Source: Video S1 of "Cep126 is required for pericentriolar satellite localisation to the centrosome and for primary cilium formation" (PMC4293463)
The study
The authors examine Cep126 (KIAA1377), a poorly characterised protein that earlier transfection studies placed mainly at the centrosome and midbody. They look at where it sits in cultured cells and test what it does in centrosome-based functions.

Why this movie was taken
It is part of the basic description of where Cep126 is found, adding live imaging to antibody staining of fixed cells. It films an hTERT-RPE-1 cell (human retinal pigment epithelial line) transiently transfected with Cep126-GFP, imaged about 24 h later on a spinning disk confocal microscope (488 nm laser). No other treatment is mentioned. The only signal is Cep126-GFP, shown in greyscale (brighter means more tagged protein); it is overexpressed. The white box marks a region that appears enlarged, about twofold, in the inset at lower left. There are 200 frames; the methods give 1 s between frames, so about 200 s if that applies here. No clock or scale bar is visible in the first and last frames.

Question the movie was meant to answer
Where is Cep126-GFP in a living cell, and does any of it move over time, and if so how?

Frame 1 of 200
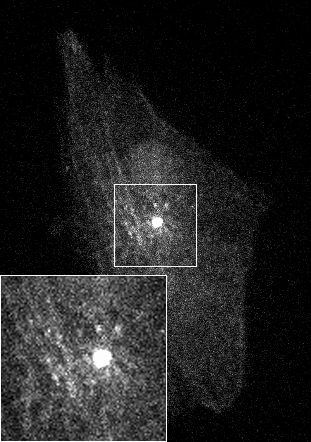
The interphase RPE-1 cell is concentrating Cep126-GFP at one compact site, almost certainly the centrosome, which sits beside a faintly brighter rounded area that is probably the nucleus. In these cells the centrosome is a pair of centrioles wrapped in pericentriolar material. It anchors many microtubules, along which dynein carries cargo inward and kinesins carry it outward. Among those cargoes are pericentriolar satellites, small protein granules that deliver and store centrosome components.

The focus is saturated, so it cannot resolve the two centrioles or report how much protein is there. Fainter puncta lie around it, two of them on the nuclear side and more scattered to one flank, where some line up in rows. They could be satellites or other small Cep126 assemblies, possibly on microtubules, but overexpression could also produce aggregates, and without a second marker their identity stays open. Weak streaks run along the cell's long axis toward a tapering end, suggesting that some protein associates with filaments, either microtubules or stress fibres. The rest is a dim cytoplasmic pool.

One frame cannot show movement. The recording will test whether the puncta jiggle in place, diffuse, or make directed runs to or from the centrosome, as motor transport would predict.

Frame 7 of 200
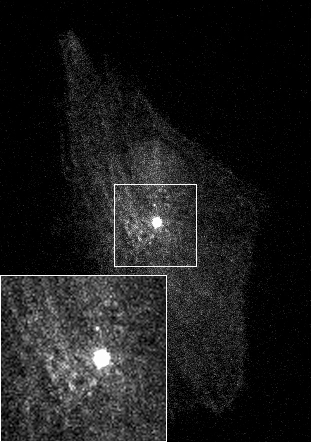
The centrosome holds Cep126-GFP at a fixed site, and over these first 6 s (if frames are 1 s apart) the assemblies around it largely keep their places too. The saturated focus barely shifts, as expected for an organelle held by its microtubule array, although saturation would hide any exchange of protein.

Of the two puncta on its nuclear side, one stays near its original position and is sharp at the end, while its neighbour is seen for about 5 s and then fades from view. On the flank the grain changes from frame to frame, but most of that flicker is photon noise: the underlying rows keep nearly 90% of their pattern over 5 s. They lie side by side along the cell's long axis, so Cep126 assemblies are probably held on filaments there, either microtubules or stress fibres. I see no streaming, though a few fast particles could be lost in the noise.

The cytoplasmic pool dims by almost a fifth and the flank by about a tenth, probably through photobleaching rather than protein loss.

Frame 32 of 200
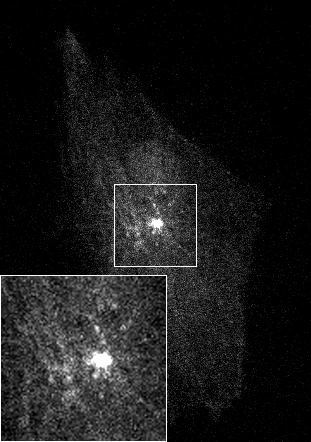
The centrosome keeps its place while Cep126-GFP assemblies regroup slowly around it over roughly 25 s. Its compact, rounded focus becomes wider and more ragged, with small assemblies right against it by the end. They may be docking there, or the focal plane may have shifted slightly to reveal them or the second centriole; saturation prevents a choice.

The persistent punctum on the nuclear side has a fine tail on its far side through most of the interval, so it is probably a longer particle or a bead on a filament, and at frame 32 fainter signal bridges part of the gap to the centrosome. A punctum is seen again at its neighbour's earlier site around frames 16 to 25, then fades. A file of signal also runs from the flank to the centrosome around frames 17 to 19.

Beneath the noise, the flank keeps its parallel rows, and faint lines fan out from the centrosome on its other sides. That fan strengthens the case for Cep126 on microtubules, where dynein could draw particles inward, as shown for pericentriolar satellites in other work. I still cannot trace a particle into the centrosome, so inward transport remains a guess.

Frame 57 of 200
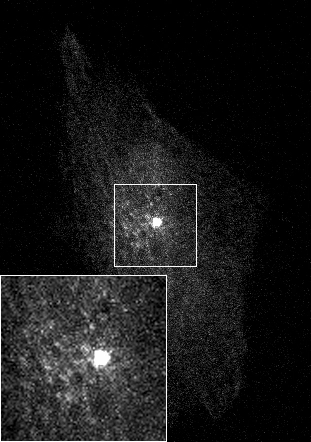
The nuclear-side Cep126-GFP assembly begins to swing sideways toward the particle-rich flank instead of being carried inward: it stays at nearly the same distance from the centrosome while its bearing changes by about 6 degrees. A particle walking along its own tail would have moved nearer or farther, so a slowly pivoting or sliding filament probably carries it. Lack of an inward run does not rule out a satellite: in RPE-1 cells most CCDC66-labelled satellites show short diffusive motion and only about 14% make directed runs (PMC6776500). The assembly dims from about frame 51 to 57, perhaps by moving slightly out of focus.

The centrosome's focus becomes rounder by frame 45, which argues against lasting docking of the earlier neighbours. A short arm then joins its nuclear and flank-facing side around frames 47 to 50, with a punctum on it that appears nearer the centrosome at 50 than at 49, and signal returns there from about frame 55. This could be an inward step, but two frames cannot establish that it is one particle.

On the flank, the rows keep their places, parallel to one another rather than leading into the centrosome, with no net inward flow visible.

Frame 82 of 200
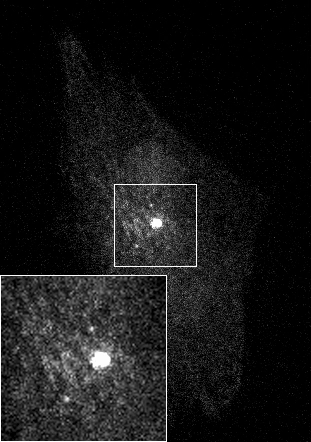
Cep126-GFP intermittently forms linear tracks that reach the centrosome, while the larger assemblies keep their positions. A thin arm joins the centrosome's focus on the side between the nucleus and the particle-rich flank. It is short around frames 68 to 73, longer and curved at 77 and 78, and gone by frame 82. This could be a microtubule decorated with Cep126, a file of particles, or one particle smeared by movement during the exposure; its direction cannot be read. On the flank, slanted rows persist through the interval and also suggest filaments, though they run side by side rather than converging on the centrosome.

The nuclear-side assembly is clear again from frame 58, so its earlier dimming was not dispersal or lasting bleaching. It continues its slow swing toward the flank at an unchanged distance, with its fine tail still pointing away from the centrosome. Its changes between dot and streak in single frames are no larger than noise would give. On the flank, one bead-like assembly holds its place throughout, and another, farther from the nucleus, becomes a sharp punctum from about frame 79, through either compaction or better focus.

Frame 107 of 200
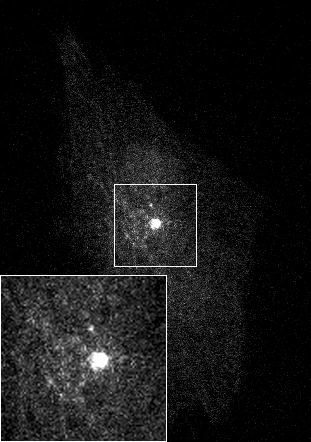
The Cep126-GFP assemblies close to the stationary centrosome mostly hold their ground, and finer signal changes around them. The nuclear-side assembly reaches its farthest point toward the flank around frames 90 to 95, then swings back a few degrees by frame 107, always at the same distance from the centrosome. This return suggests a tethered particle on a filament that bends or pivots, rather than a motor run. Its fine tail keeps the same tilt, so the particle does not tumble freely.

The centrosome again carries short projections on its flank-facing side, clearest at frames 85 to 86 and weaker at 90, then is compact by frame 95. Their return to roughly the side where the earlier arm appeared suggests a recurrent particle route or attached microtubules there, although no particle can be followed in or out.

On the flank, the sharp outer punctum persists at its site until about frame 95, then fades. The bead closer to the nucleus, already there before, brightens from about frame 91 and is strong through 106. A punctum on the far nuclear side shows clearly only at frame 103, so it may have moved quickly or crossed the focal plane. Local, intermittent motion still fits better than steady inward transport.

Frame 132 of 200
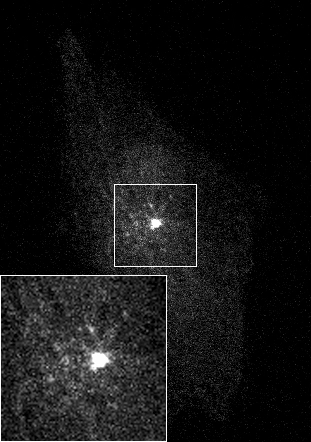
Cep126-GFP keeps a fixed pericentrosomal layout while fainter signal around it comes and goes. The nuclear-side assembly holds both its distance from the centrosome and its bearing for another 25 s or so, so its earlier sideways swing has stopped. Its tail keeps the same tilt, which suggests an elongated particle, or a few particles, held along a stable filament.

The flank bead stays at its site throughout, within parallel rows that also persist, so tethering may be common here. Its changes in sharpness from frame to frame are mostly noise. A faint line now runs along the flank past the centrosome, away from the nucleus, without joining it.

On the other side of the centrosome from the flank, a punctum appears near the nuclear-side assembly at frame 119. Around frames 131 and 132 a faint line extends from the centrosome on that side, with a punctum farther out. This could reflect outward movement along a microtubule, but the particle cannot be linked between these views. The centrosome itself stays nearly put and grows a blunt, ragged bulge on its flank-facing side, away from the nucleus, from about frame 123.

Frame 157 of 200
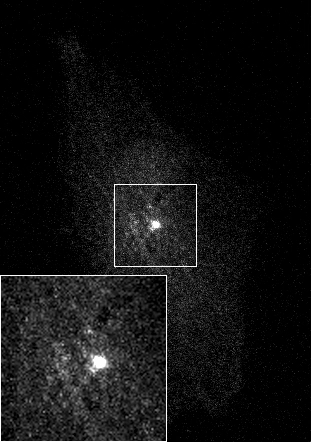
The centrosome steps slightly away from the nucleus between about frames 135 and 143, by roughly a sixth of its width, and its nuclear-side Cep126-GFP assembly moves the same way more slowly. The cell's outline does not shift with them. Their distance stays nearly constant, which suggests a mechanical link between the two, perhaps a shared filament; gentle pulling on the centrosome's microtubules could drive the step, although its saturated, bulging outline limits precision. The assembly is still present at frame 153, where it looks faint only through noise.

The outer punctum seen at frame 132 is near that spot again at 136 and 138, which weakens my suggestion of an outward run. A second punctum about halfway to the centrosome is brighter at frames 137 and 140, but the outer one is back from 141 to 148. Two separate sites therefore fit better than an inward step.

On the flank, the grains form a looser band, clearest around frames 143 to 153, and rows run past the centrosome rather than into it, including a line reaching beyond it. The particles there may lie along microtubules not aimed at the centrosome, though stress fibres remain possible.

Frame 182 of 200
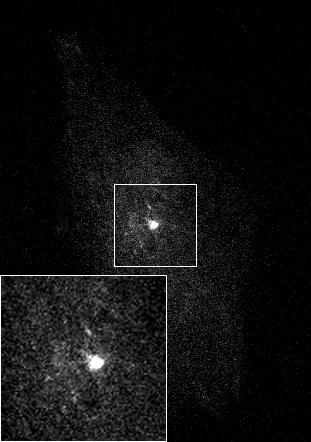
The centrosome carries its longest-lasting Cep126-GFP projection so far, on the side facing the nucleus and the flank. It is strong from about frame 161 to 173, with a punctum beside the focus at 163 to 168, and a weaker one shows at 178. The punctum neither clearly merges nor leaves, so it may be docked or held on a short stretch of microtubule. Its return to the same side as earlier arms supports a preferred site of attachment or particle traffic there.

The nuclear-side assembly is still held at its usual distance. The centrosome's focus drifts slightly toward the flank late in the interval, by a fraction of its own width, and the assembly shifts a little the same way. That again suggests a link between them, although the saturated, ragged outline makes so small a shift uncertain.

The flank dims along with the cytoplasm, probably by bleaching, while its bead stays in place. Discrete puncta farther from the nucleus are seen intermittently through the interval, so they need not have dispersed outward. The line passing beside the centrosome on the flank becomes distinct, bordering a patch poor in Cep126, and probably marks a filament carrying the protein.

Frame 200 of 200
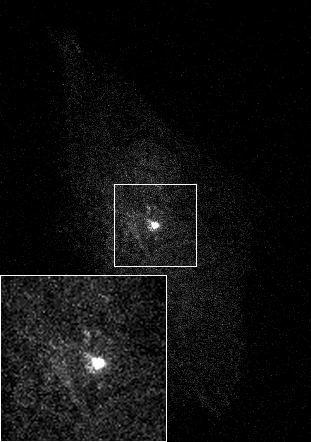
Cep126-GFP ends the recording as it began, concentrated at a stable centrosome with small assemblies held nearby. The nuclear-side assembly stays at its usual distance to the end, swinging a few degrees farther toward the flank in the last frames. A speck lies between it and the centrosome at several points from frame 193 to 197; it could be a particle on the same filament, but I cannot see it arrive. At frame 200 the assembly looks fainter and more fragmented, which in one frame may be noise. Tethering still fits best.

On the flank, a line passes beside the centrosome and reaches beyond it, away from the nucleus. It is clearest from about frame 183 to 192, fainter afterwards, and visible again as a longer line at 200. Its steady position suggests that Cep126 is strung along a lasting filament, probably a microtubule, although stress fibres remain possible.

The centrosome edges back from the flank, so its earlier shift was probably slight wobble rather than sustained pulling. Overall, Cep126-GFP here shows local, intermittent motion on a largely stable filament layout. Directed transport would need a brighter signal and particle tracking, and a microtubule marker or depolymerisation would test the link to microtubules.

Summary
Cep126-GFP is concentrated at the centrosome of this RPE-1 cell, with small assemblies around it, faint filament-like lines and a dim cytoplasmic pool. In interphase cells, microtubules anchored at the centrosome carry satellite particles, but no marker here identifies these assemblies or their tracks. Assuming 1 s frames, the centrosome stays saturated for about 200 s and shifts by about a third of its own width, away from the nucleus and toward one flank, mostly after 100 s and with a step at about 135–143 s.

The flank looks grainy and changeable from second to second, but most of that is noise. Its rows keep over 80% of their pattern across 5 s and about 70% across 15 s, and one bead stays at the same site throughout. A nuclear-side assembly also persists, always at a similar distance from the centrosome. It swings toward the flank, mostly between 40 and 95 s, and partly returns. Short projections appear on the centrosome's nuclear and flank-facing side at about 47–50, 55–65, 68–73, 77–79, 85–86 and, most strongly, 161–173 s. The cytoplasm dims to less than half, probably by photobleaching, so late losses of particles are hard to interpret.

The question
Partly answered. Location is clear: Cep126-GFP is strongest at one juxtanuclear focus, almost certainly the centrosome, with fainter assemblies nearby. Some of it moves: the flank pattern remodels over tens of seconds, projections come and go within seconds, and one assembly swings around the centrosome. How it moves is only partly settled. The flank shows no net flow toward the centrosome, and I could not follow any particle into or out of it. A few fast motor-driven runs could be lost in the noise. This is compatible with satellites: in RPE-1 cells about 86% of CCDC66-labelled satellites moved only diffusively and about 14% made directed, microtubule-dependent runs (PMC6776500). Overexpression leaves open whether the endogenous protein behaves this way.

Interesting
The nuclear-side assembly keeps its distance from the centrosome while swinging by about 13 degrees, and it follows when the centrosome steps away from the nucleus. A link to a slowly pivoting microtubule, or to another structure attached to the centrosome, could explain both. I am fairly confident of the swing, and moderately that it is one particle, because it is present almost continuously. Three-dimensional tracking with centriole, cilium and microtubule markers would test it.

Cep126-GFP outlines two filament arrangements once noise is averaged out over many frames. Parallel lines run along the flank into the tapering end and do not aim at the centrosome, while fainter lines fan out from the centrosome elsewhere. The fan is what a microtubule array would produce; the parallel lines could be microtubules or stress fibres. My confidence is moderate that Cep126 coats filaments when abundant. Microtubule and actin co-labelling, nocodazole and lower expression would distinguish the possibilities.

The assemblies favour one flank throughout, where the parallel lines run, so the pericentrosomal zone may follow filament density or cell polarity. The asymmetry is clear in this cell, but its cause is a guess and one focal plane may bias it. Z-stacks of many cells expressing endogenously tagged Cep126 would help.

